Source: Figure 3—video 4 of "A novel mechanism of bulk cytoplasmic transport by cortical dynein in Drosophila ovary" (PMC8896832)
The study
The authors image living Drosophila egg chambers, dissected into halocarbon oil, to study how material gets from the nurse cells to the oocyte. These cells are connected by cytoplasmic bridges called ring canals. They test the roles of microtubules and the motor dynein.

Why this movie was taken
The authors wanted a neutral probe that motors do not normally carry along microtubules. They expressed GEMs, Sapphire-tagged proteins that self-assemble into fluorescent particles of about 40 nm (the grey channel). This is a control egg chamber, without dynein knockdown. F-Tractin-tdTomato, an F-actin label (magenta), marks the ring canal between a nurse cell and the oocyte. After the title card there is one panel, with a clock in seconds starting at 0. Scale bar 10 µm. GEM tracking movies in the paper were taken every 2 s for 2 min; whether this one was is not stated. The stage, which side is the oocyte, and the identity of the larger bright round objects are not given.

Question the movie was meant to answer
How do GEM particles behave in and around a ring canal between a nurse cell and the oocyte?

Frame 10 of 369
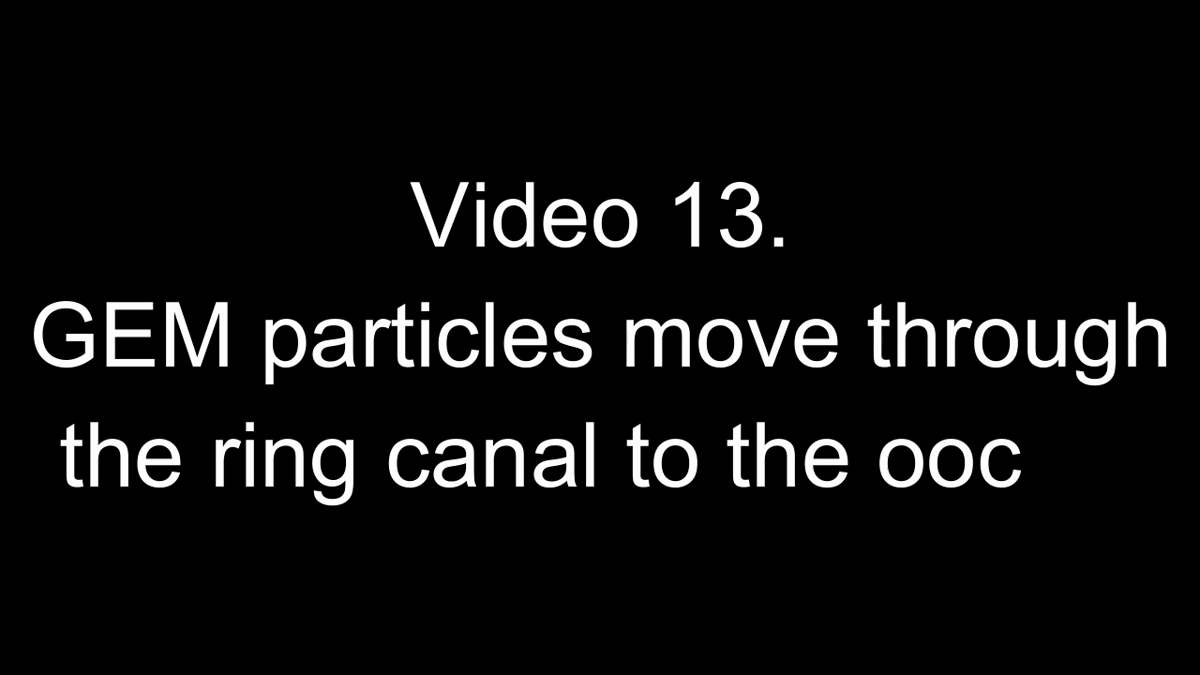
A Drosophila egg chamber feeds one oocyte from 15 sister nurse cells. The germ cells arise by incomplete divisions, so they stay joined by ring canals, cytoplasmic bridges lined with F-actin. The nurse cells make RNA, protein and organelles, and the oocyte, which is largely silent in transcription, grows by receiving them. In earlier work, dynein was found to carry selected cargoes along microtubules into the oocyte, while a late, actomyosin-driven contraction of the nurse cells dumps the remaining cytoplasm.

This experiment asks whether something less selective also operates. GEMs are foreign 40 nm particles with no expected motor adaptor, so they should report what the cytoplasm itself does. If they only diffuse, they should wander both ways through the canal; if the cytoplasm is carried in bulk, perhaps because dynein moves microtubules that drag the surrounding fluid, neighbouring GEMs should drift together toward the oocyte. F-Tractin marks the canal rim they must pass. Because dynein is intact here, this control can show whether flow exists but cannot alone show that dynein drives it.

The egg chamber is not yet visible: the opening title states that GEMs move through the canal to the oocyte, which is the authors' conclusion and still has to be checked against the particles.

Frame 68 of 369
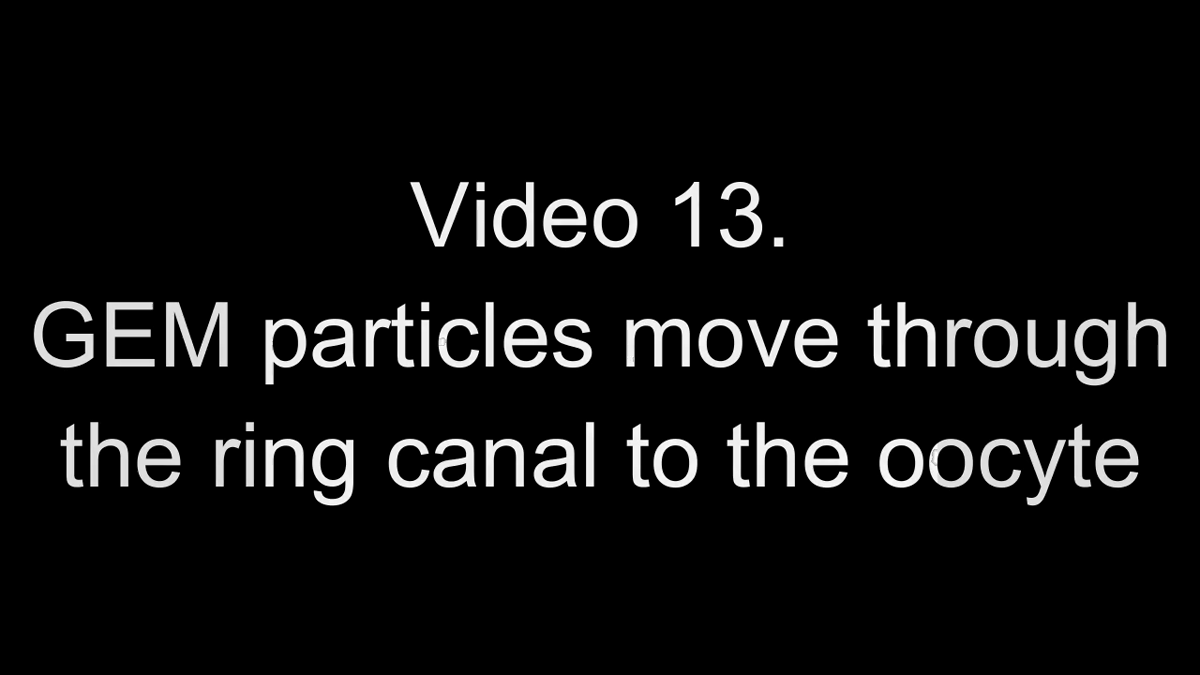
The egg chamber has still not appeared. The title is complete and beginning to fade, so these frames say nothing yet about the nurse cell, the ring canal or the GEMs, and the claim that particles move to the oocyte remains untested.

One point will matter once the cells are in view. In other cells, 40 nm GEMs typically diffuse at a few tenths of a square micrometre per second, so one could wander about a micrometre in a couple of seconds with no flow at all. A single particle crossing the F-actin rim would therefore be weak evidence for transport. Stronger evidence would be many neighbouring particles holding the same direction over several seconds, especially if the larger objects, which should diffuse much less, drift with them.

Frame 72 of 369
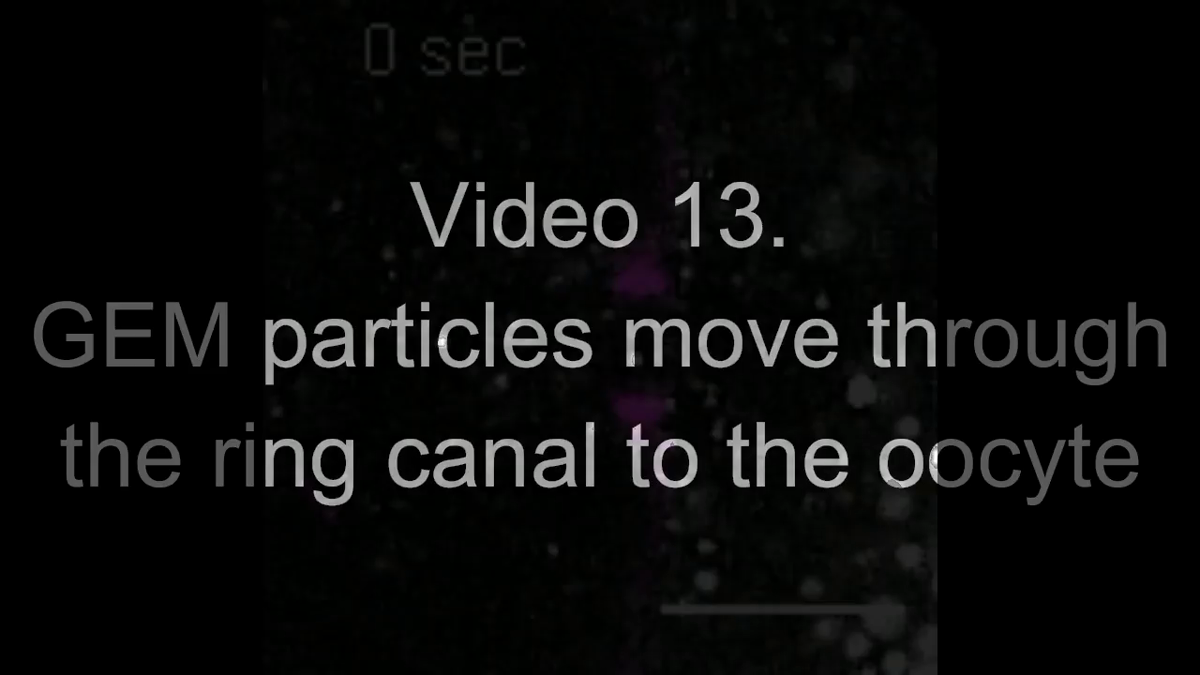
The ring canal comes into view as an open bridge between two germ cells. F-Tractin marks two F-actin-rich patches facing each other across a dark gap, as expected if the optical section cuts the ring through its rim. A faint F-actin line continues beyond the patches, probably the cortex along the apposed membranes. By the scale bar the opening is roughly 4 µm, about a hundred times the width of a 40 nm GEM, so the rim itself should not block single particles.

Small puncta, probably GEMs, lie on both sides, while larger round bodies are concentrated in one cell. They could be yolk or lipid stores, which would make that cell the oocyte, but GEM clusters are also possible, so this assignment is provisional.

The clock still reads 0 s and the picture is only fading in, so brightening puncta report neither arrival nor movement. Direction of transport remains untested.

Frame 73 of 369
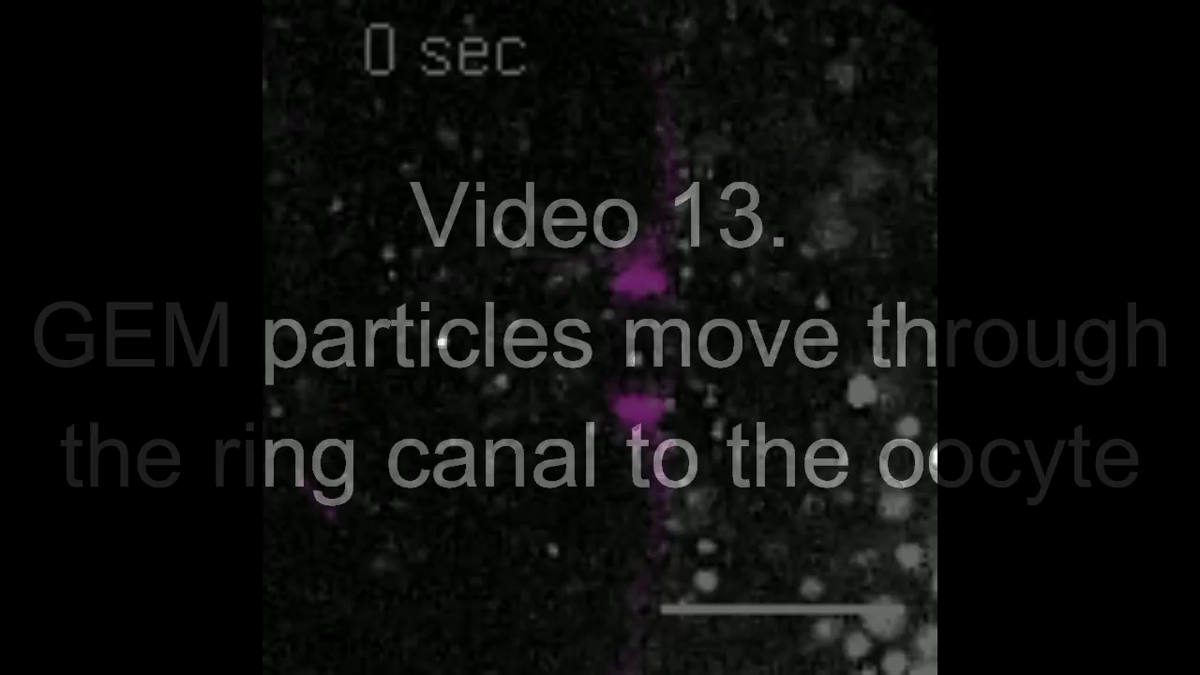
Nothing has moved yet: the clock still reads 0 s, and the image is only emerging from under the title. What gets clearer is the starting arrangement. The F-Tractin line now runs away from both rim patches, which supports reading it as cortical actin along the two cells' apposed membranes, with the ring canal as the gap in that barrier. At least one punctum, probably a GEM, lies between the rim patches, so the lumen is accessible to particles, but its presence there says nothing about which way it is travelling.

The larger bodies crowding one cell are resolved at roughly 1 µm, far too big to be single 40 nm GEMs, which would appear as blur-limited spots. They may be yolk or lipid stores, or GEM aggregates. Their scarcity in the other cell still favours the crowded cell as the oocyte, without proving it.

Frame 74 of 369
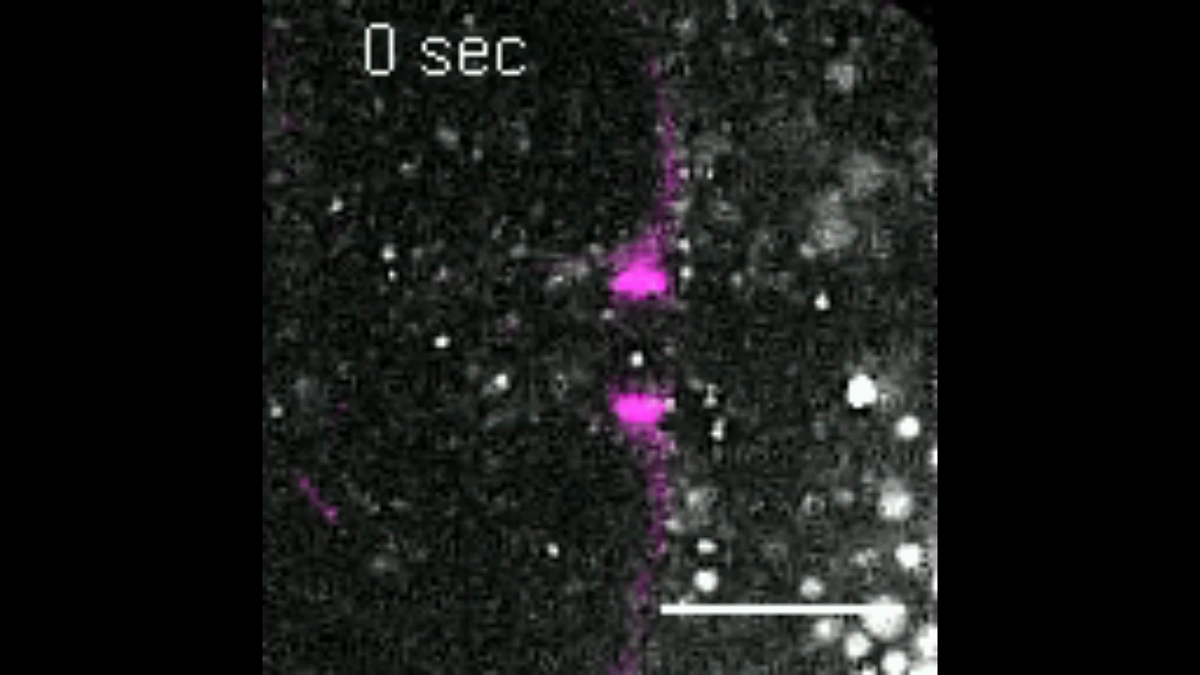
The clock still reads 0 s, so the germ cells have had no time to act. The particles and both rim patches hold their places, and the brightening is only the end of the fade-in.

This gives a clean starting state. F-actin in the rim extends about 2 µm along the axis of the canal, making it a short channel rather than a thin hoop, and the F-Tractin signal tapers from each patch into the cortical line between the cells. A compact punctum, probably a GEM, sits in the lumen clear of both walls, and others lie in the cytoplasm at either mouth. These puncta are sparse enough that some could be followed individually.

At the diffusion rates mentioned earlier, a free GEM would take several seconds to wander the channel's length. A faster crossing, shared by successive particles in one direction, would point to flow. Neither has been seen yet.

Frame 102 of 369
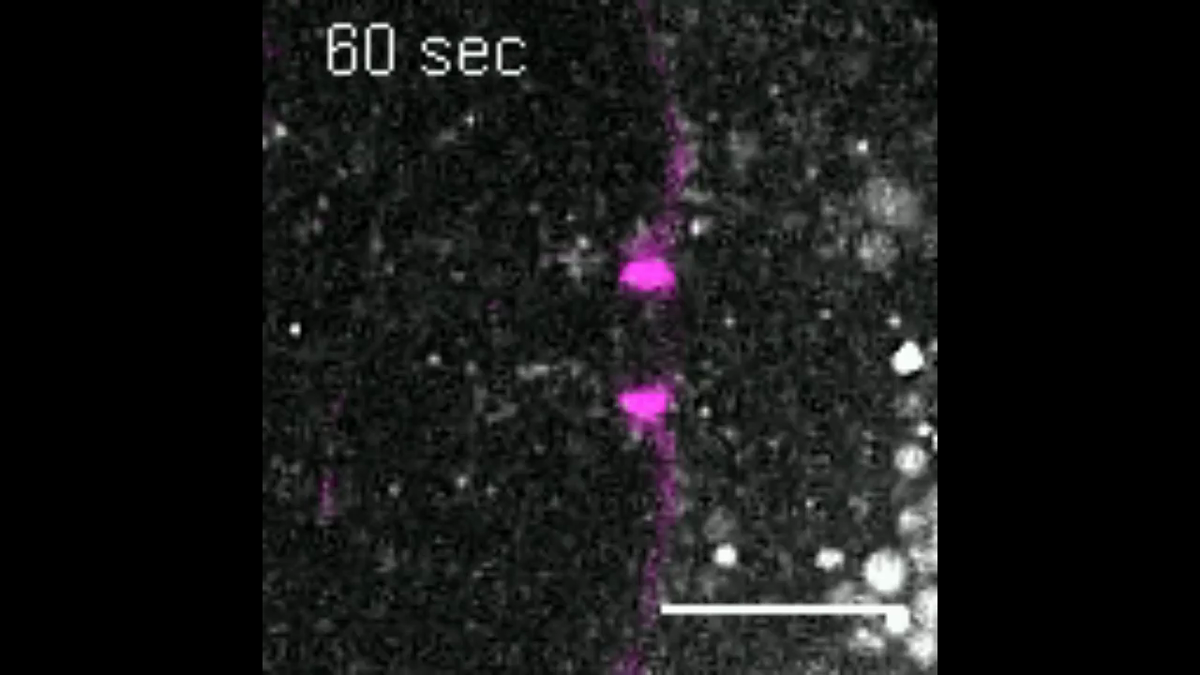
Cytoplasm is moving from the presumed nurse cell through the ring canal into the presumed oocyte. From 0 to 60 s the fine texture in the lumen drifts that way at very roughly 80 nm/s, while the F-actin rim shifts less than 0.4 µm. The lumen punctum advances about 0.3 µm by 5 s and is probably one of two near the oocyte-side end of the lumen at 10 s. A fainter one passes along one wall between 30 and 60 s, covering nearly 2 µm. Diffusion could produce any single step, but not so readily a shared direction.

Beyond the mouth the drift is slower, about 20 nm/s, as expected where a narrow channel opens into a wide cell. Farther in, the brightest large body facing the canal moves away about 1.6 µm in 40 s (roughly 40 nm/s), and bodies on either flank move outward more slowly and partly converge on the axis. Inflow could push them, but the presumed oocyte's own streaming could too.

In the presumed nurse cell, cytoplasm near the canal axis creeps toward the opening at 10–20 nm/s, yet a punctum beside the rim hardly moves. The flow is therefore not uniform, and some particles are probably held or clustered.

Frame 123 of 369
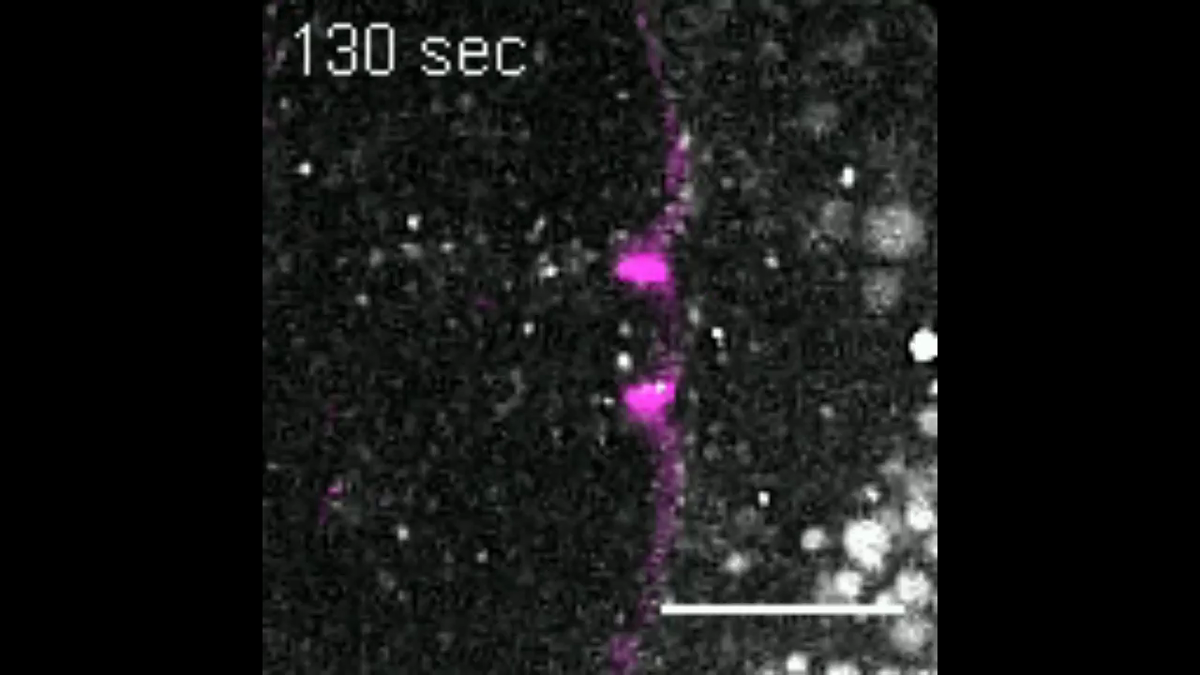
The ring canal is drawing in more than small particles. A faint, curved structure about 2 µm long, visible in the GEM channel, lies about 4.5 µm from the canal centre in the presumed nurse cell at 60 s, then travels along the canal axis and reaches mid-lumen by 115–120 s, about 80 nm/s. It is too large for a single 40 nm particle and could be an organelle or a string of GEMs. Diffusion would not readily carry it so steadily, so it supports bulk movement through the canal. A bright punctum follows, from about 3.4 µm before the centre at 115 s to 1.2 µm before it at 125 s.

Inside the presumed oocyte the cytoplasm turns rather than pushing straight on. The body facing the canal moves outward until about 105 s, then comes partway back, large bodies on both flanks shift 1–2 µm toward the axis, and the dense cluster edges back toward the canal. With the rim almost fixed, whole-sample drift cannot explain these opposing paths. Inflow or the cell's own streaming could.

A punctum about 3 µm beyond the canal centre stays within roughly half a micrometre from 110 to 130 s, so it is probably clustered or trapped. A faint F-Tractin line also strengthens across the oocyte end of the lumen, probably as the optical section shifts slightly relative to the rim.

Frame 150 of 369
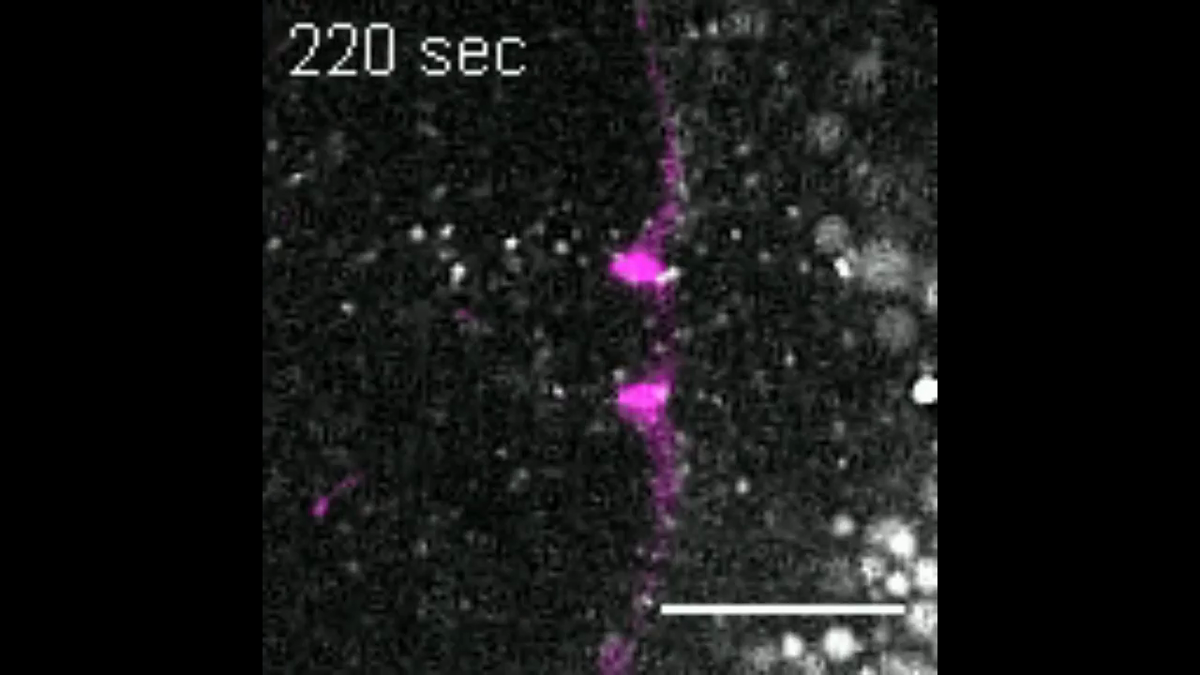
A bright GEM-like punctum crosses the ring canal into the presumed oocyte. It lies on the nurse-cell side of the lumen at 130 s, near the centre at 135 s and beyond the oocyte-side rim edge at 140 s, about 2.4 µm in 10 s. It then slows and moves only within about half a micrometre, beside another punctum that has hardly moved since 130 s. Its little movement afterwards argues against fast free diffusion and for a brief push by the cytoplasm. At 140 s a third punctum is still in the lumen, so the file of three contains one particle crossing, one already across and one behind. Across the lumen the mean drift in this interval is about 30 nm/s toward the presumed oocyte.

The presumed oocyte's large bodies keep moving coherently, mainly along the cell boundary near the canal axis. The one facing the canal and those on one flank travel about 1.5–2 µm toward the dense cluster (roughly 20 nm/s), while canal-facing bodies of the cluster move a little over 1 µm away from the boundary. This is a slow, turning stream, not a simple jet.

In the presumed nurse cell, puncta in a band leading up to one rim patch mostly keep their places for tens of seconds. They are held, or lie in slow cytoplasm beside the flow, rather than forming a supply stream.

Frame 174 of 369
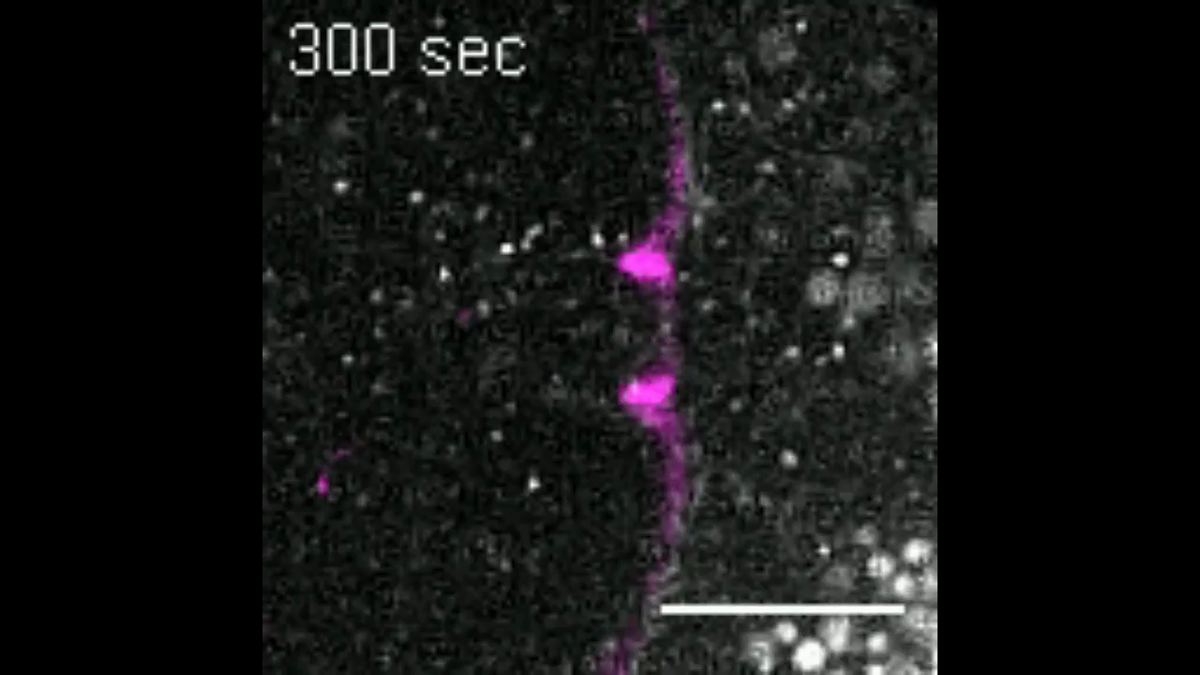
Cytoplasm still passes outward from the ring canal while the presumed oocyte's contents move across its axis. From 220 to 300 s the lumen drifts at about 30 nm/s and the cytoplasm just beyond the mouth at 20–30 nm/s, both toward the presumed oocyte. Several faint puncta share that outward drift, which is better evidence of flow than their presence at the mouth alone.

Farther in, a bright punctum stays beside the dim large bodies on one flank from 220 to about 285 s, and together they shift roughly 2 µm toward the dense cluster (about 30 nm/s). A free 40 nm particle should have wandered several micrometres from its neighbours in that time, so this one is probably clustered or held in a slow-moving network. The body facing the canal moves along in the same sense and is lost at the edge of view by about 290 s. In the cluster, the canal-facing bodies continue away from the cell boundary by about 0.7 µm, while one deeper body comes back about 0.5 µm, so the cluster does not move as one.

Puncta persist in the presumed nurse cell up to the rim, and the canal stays open and nearly fixed.

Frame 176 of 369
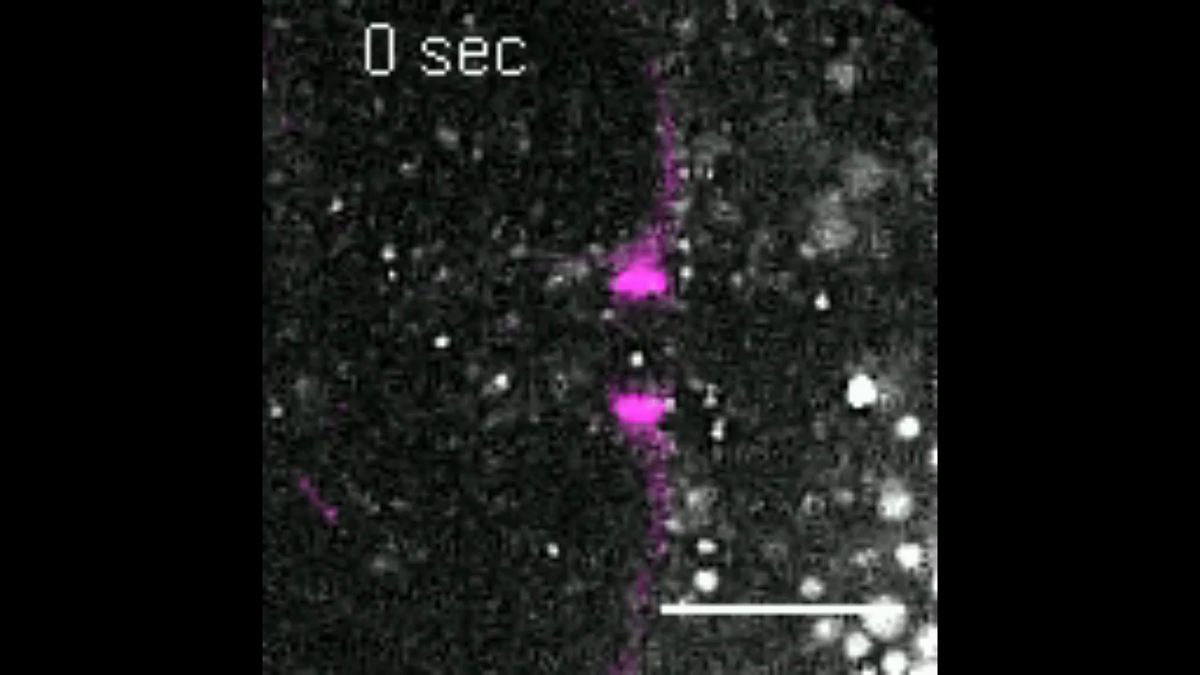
The egg chamber has not jumped back to an earlier state: the clock returns from 300 s to 0 s and the starting arrangement reappears, with one GEM-like punctum in the lumen and the brightest large body facing the canal. The recording is replaying, so the apparent rearrangement of cytoplasm here is not an event.

The restart does allow a comparison across five minutes. The ring canal keeps an opening of about 4 µm, while its F-actin rim shifts only about 0.7 µm, mostly along the boundary. The large bodies are displaced much more: the one facing the canal and a pair near the boundary have left their positions by 300 s. The faint F-Tractin line spanning the oocyte end of the opening, absent at 0 s, hints at a small focal change that could contribute. Puncta remain in the presumed nurse cell, with no obvious depletion. Transfer through the canal over five minutes is therefore small relative to that supply, or the supply is replenished from elsewhere in the nurse cells.

